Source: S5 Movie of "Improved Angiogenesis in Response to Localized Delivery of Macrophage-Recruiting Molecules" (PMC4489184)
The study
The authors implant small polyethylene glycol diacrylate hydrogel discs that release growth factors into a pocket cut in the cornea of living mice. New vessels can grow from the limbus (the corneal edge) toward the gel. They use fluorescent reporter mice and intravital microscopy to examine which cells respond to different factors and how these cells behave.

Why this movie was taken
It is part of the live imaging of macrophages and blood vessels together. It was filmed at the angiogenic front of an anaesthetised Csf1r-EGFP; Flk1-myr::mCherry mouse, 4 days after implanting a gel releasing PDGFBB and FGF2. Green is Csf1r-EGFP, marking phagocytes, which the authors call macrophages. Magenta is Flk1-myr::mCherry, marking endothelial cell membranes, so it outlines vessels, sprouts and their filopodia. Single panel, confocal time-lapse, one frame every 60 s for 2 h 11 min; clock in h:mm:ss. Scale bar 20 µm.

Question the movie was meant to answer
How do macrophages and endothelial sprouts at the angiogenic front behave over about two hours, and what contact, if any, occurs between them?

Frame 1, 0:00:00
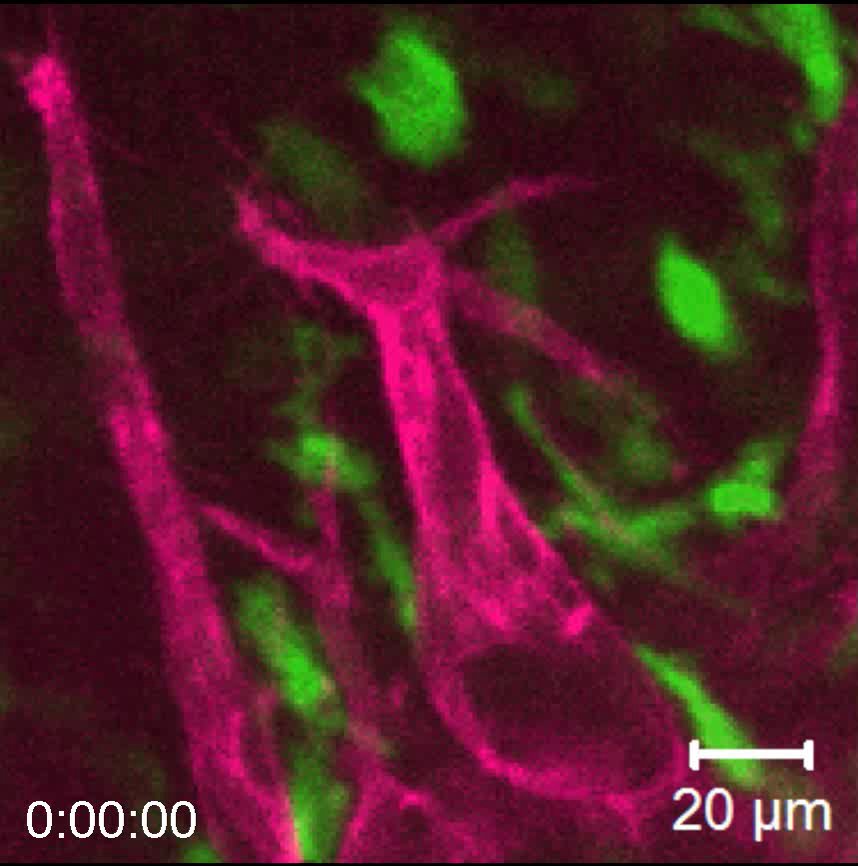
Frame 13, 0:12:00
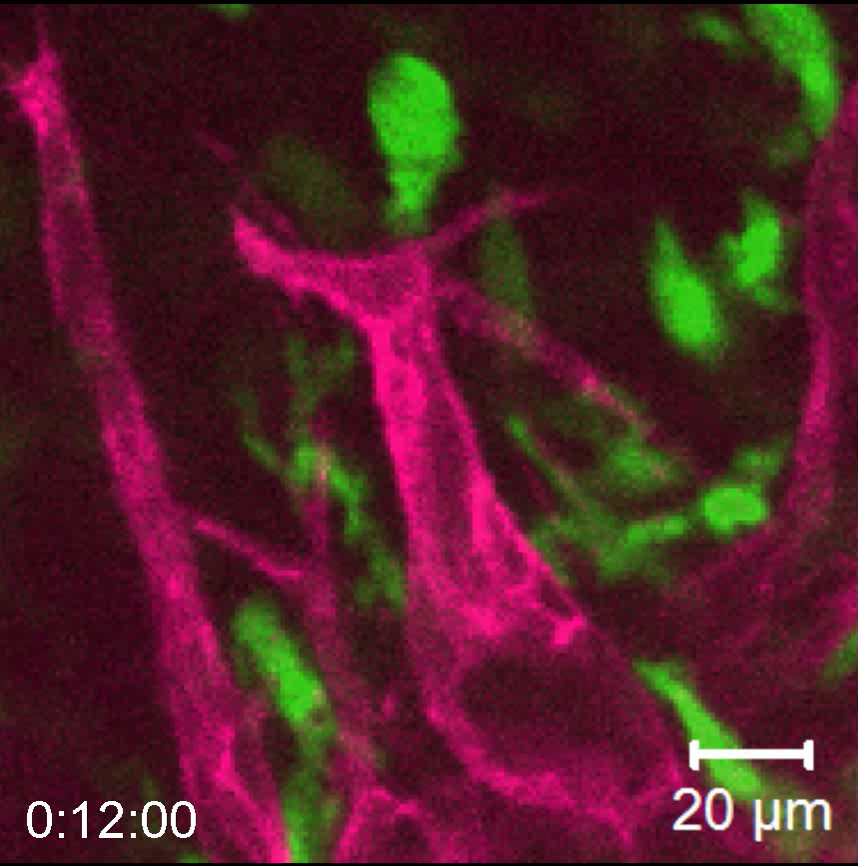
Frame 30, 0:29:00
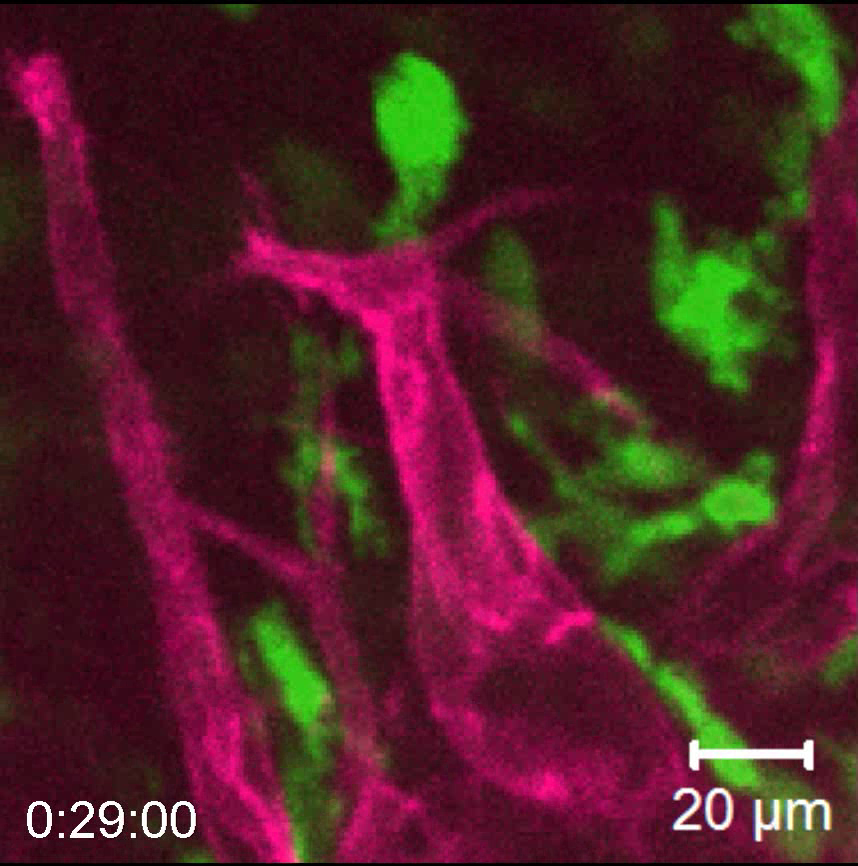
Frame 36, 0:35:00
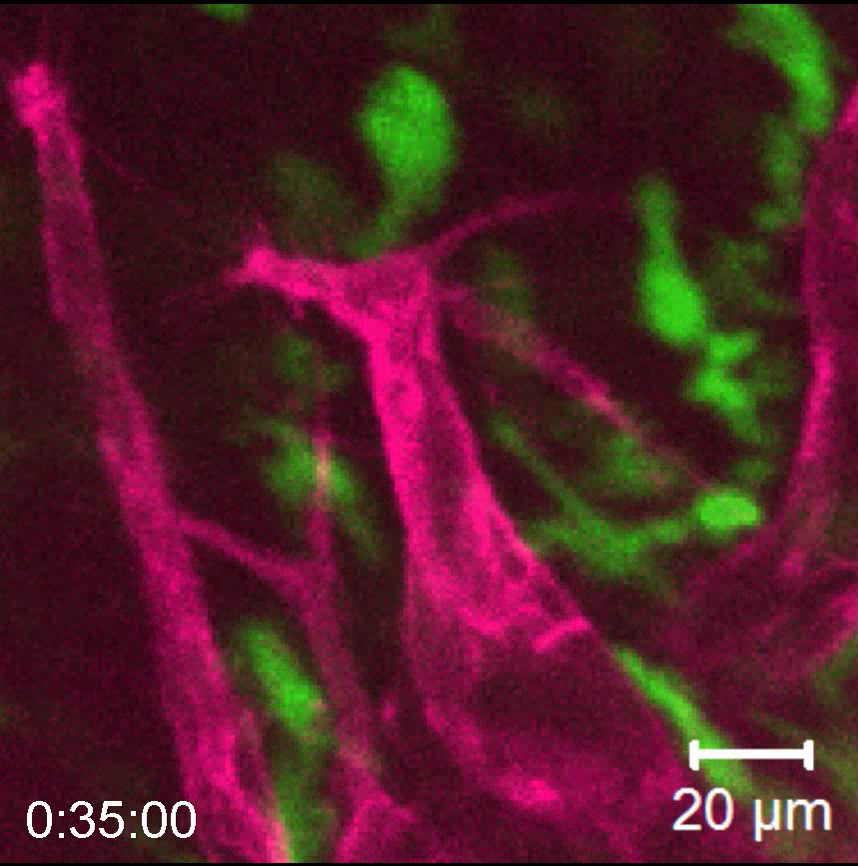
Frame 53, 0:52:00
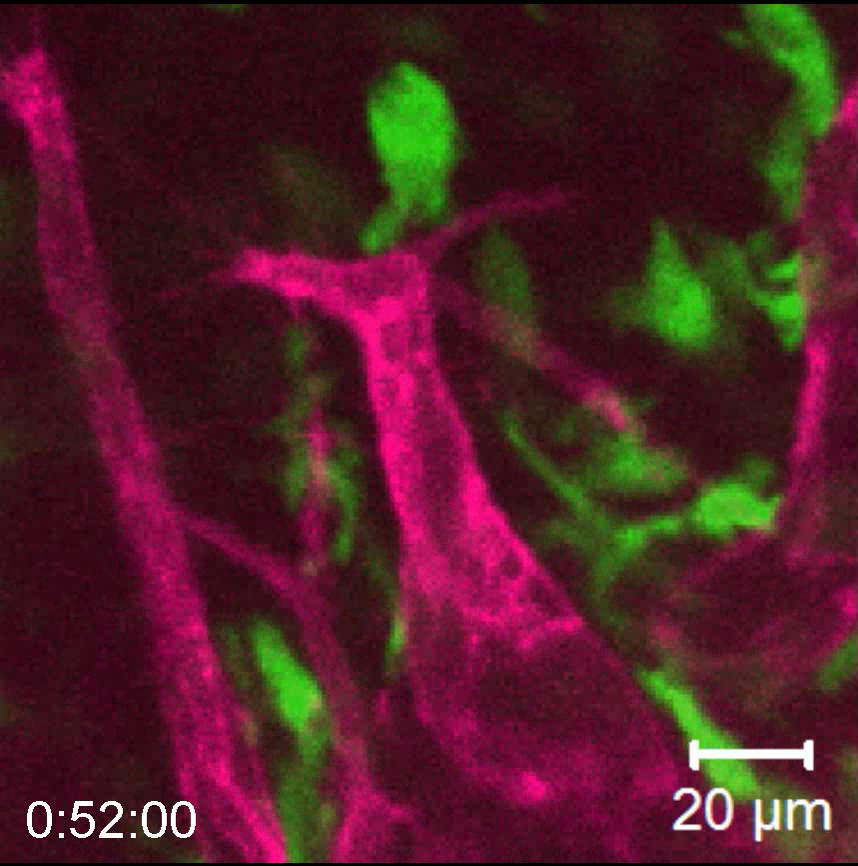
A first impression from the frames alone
A macrophage link appears to span the gap before the endothelial process fills it, and parts when the process arrives. Frames: from the start, branched Csf1r-EGFP signal runs from near the central sprout's wall to a rounded end beside the right-hand vessel. The rounded end hardly moves while the side process's thick part advances toward it for about 1.5 h. The link stays visible to about 1:33, fades at 1:37 and is gone by 1:41, roughly when the thick part abuts the rounded end. The rounded end then remains as a small cap at the endothelial tip, and the rest gathers near the sprout wall. Established: macrophages have been reported to bridge or stay with joining sprouts in other systems. Inference: the macrophage may mark or hold the target site and be released on arrival. Two separate cells or a focus change could look the same.

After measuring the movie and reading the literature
Macrophage link parts, but not at first contact
In one event in a mouse cornea, a macrophage-labelled strand across a gap came apart after about 97 minutes, but the thin tip of the advancing vessel branch had already reached the strand's far end nearly an hour earlier, so the parting does not mark first contact.

This rests on one event. What the reader's idea most needs, z-stacks, single-cell labelling and many sprouts, is not available, and the timing tests that could be run came out against release at first contact.

At the growing edge of a mouse cornea a thin side process of a vessel sprout advances toward a neighbouring vessel. Below it a branched macrophage-labelled structure runs to a bright rounded end in its path. The first reader proposed that this link holds the target and lets go when the process arrives.

The structure is real. Measured from the sprout's fork, the rounded end stays put within about a micrometre. The link persists to frame 96, then falls from roughly 98 to 60 grey levels between 1:36 and 1:40. Integrated signal in the branched part rises afterwards, as if an arm were drawn in, although its peak brightness first dips. The link survived an earlier focus step and was lost without one, but slow tilt remains possible.

The process has a thin filament ahead of its thick part. It overlaps the rounded end by 0:35-0:43, some 55 minutes before the link goes. Two isolated cells of like brightness show that green bleed-through cannot explain this; contact in depth is untested. The thick part advances about 16 µm, and its front sits about 5 µm short of the rounded end from frame 85 to 121.

Some measurements favour the reader. Magenta near the rounded end rises strongly shortly before the loss, though across the focus step, magenta over it rises again across the loss, and the bulge's peak keeps creeping forward. A delayed link between the thick part and the release is therefore not excluded.

Neither of two other movies shows release on arrival. In S6 one arm spanning two settled vessels disappears twice with no sprout arriving; that is day 11, not a sprouting front, and focus is not fully excluded. In S4 an arm seems kept at a sprout tip by eye, but the signal is too weak to measure.

The paper already reports a macrophage keeping close to this same process, and its Fig 6a shows the link thinning and gone, without comment. Macrophages in the gap before vessels join are known in fish wounds, usually retained, and at meeting tip cells in retina. What is left as new is one link's timing.

The most likely reading is ordinary arm retraction beside a growing sprout. Its cause, and whether the two parts are one cell, cannot be told here.

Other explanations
(a) Holding the target and release on arrival (the reader's inference): about 8%. For: static cap in the path, later a cap on the tip; thick part near, and overlap rising, around the loss. Against: thin overlap about 55 min earlier; 0 of 2 other movies show release on arrival; 2 of 2 S6 losses need no arrival; n = 1.
(b) Focus change only: about 22%. For: real, continuing z drift; other structures change at frame 84; the branched part dims at the loss. Against: the link survives the frame-84 step, none occurs at 96-101, integrated green rises. A slow tilt could still remove a thin arm.
(c) Cap and branches always two cells whose arms separated: about 40% as anatomy, compatible with the best explanation or (a), so not added to the total. Cap about 190, arm about 100; no remnant seen. Needs a z-stack.
(d) Detached fragment or corpse at the tip: about 5%, untested.
(e) Green bleed-through simulating early contact: very unlikely; 1-3 grey levels in two control cells against 29 rising to 35-39 over the cap. The cap is already about 7 above surround at frame 1, so only the rise is informative. Overlap in projection does not prove contact.

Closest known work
Nearest: PMC4489184 (source, opened): the same process and a macrophage staying with it, plus a different bridging macrophage that leaves. Left as new: only the description of this one link's loss and its timing relative to the thin tip.
PMC6028026 (opened in passages): zebrafish wound macrophages sit in the gap between vessel tips and wrap the joining vessel, generally until patency. Same: macrophage in the gap before joining. Differs: retained.
PMC3018482 (opened in passages): mouse retinal microglia where tip-cell filopodia meet; summarises the scaffold proposal of Fantin 2010 and the guidepost idea. No release described; contact not needed for sprouting in vitro.
PMC5493593 (opened in passages): zebrafish macrophages support endothelial cells until they reconnect, and contact unstable vessels before regression.
PMC6045577 (opened in passages): live cornea sprouting and fusion; says leukocyte-tip cell interplay in inflammation is little known.
PMC11855996 (opened in passages): monocytes implicated in cxcl12-guided vessel connection in zebrafish; no bridge release.
PMC2938310 (Fantin 2010): could not be opened; known only through the papers above.

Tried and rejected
Whole-field registration was unstable; replaced by matching the fork. First cap tracker started wrongly; replaced. First red kymograph was noisy; replaced by background-subtracted profiles in blue; its frame-43 gap of 7 px follows a threshold failure and was not used. No repeated frames or overall dimming: mean green 28-32, saturated pixels 0.3%. S4 arm retention: the fixed-window measure gave weakest green against background 34/19 (frames 29-35) falling to 20/16 (64-70) and 17/15 (71), with visible dimming and no registration, so it neither confirms nor refutes what the eye sees; the earlier statement of a kept contact is reduced to by-eye. The S6 arm root is near saturation for most of the movie, so it is no focus control.

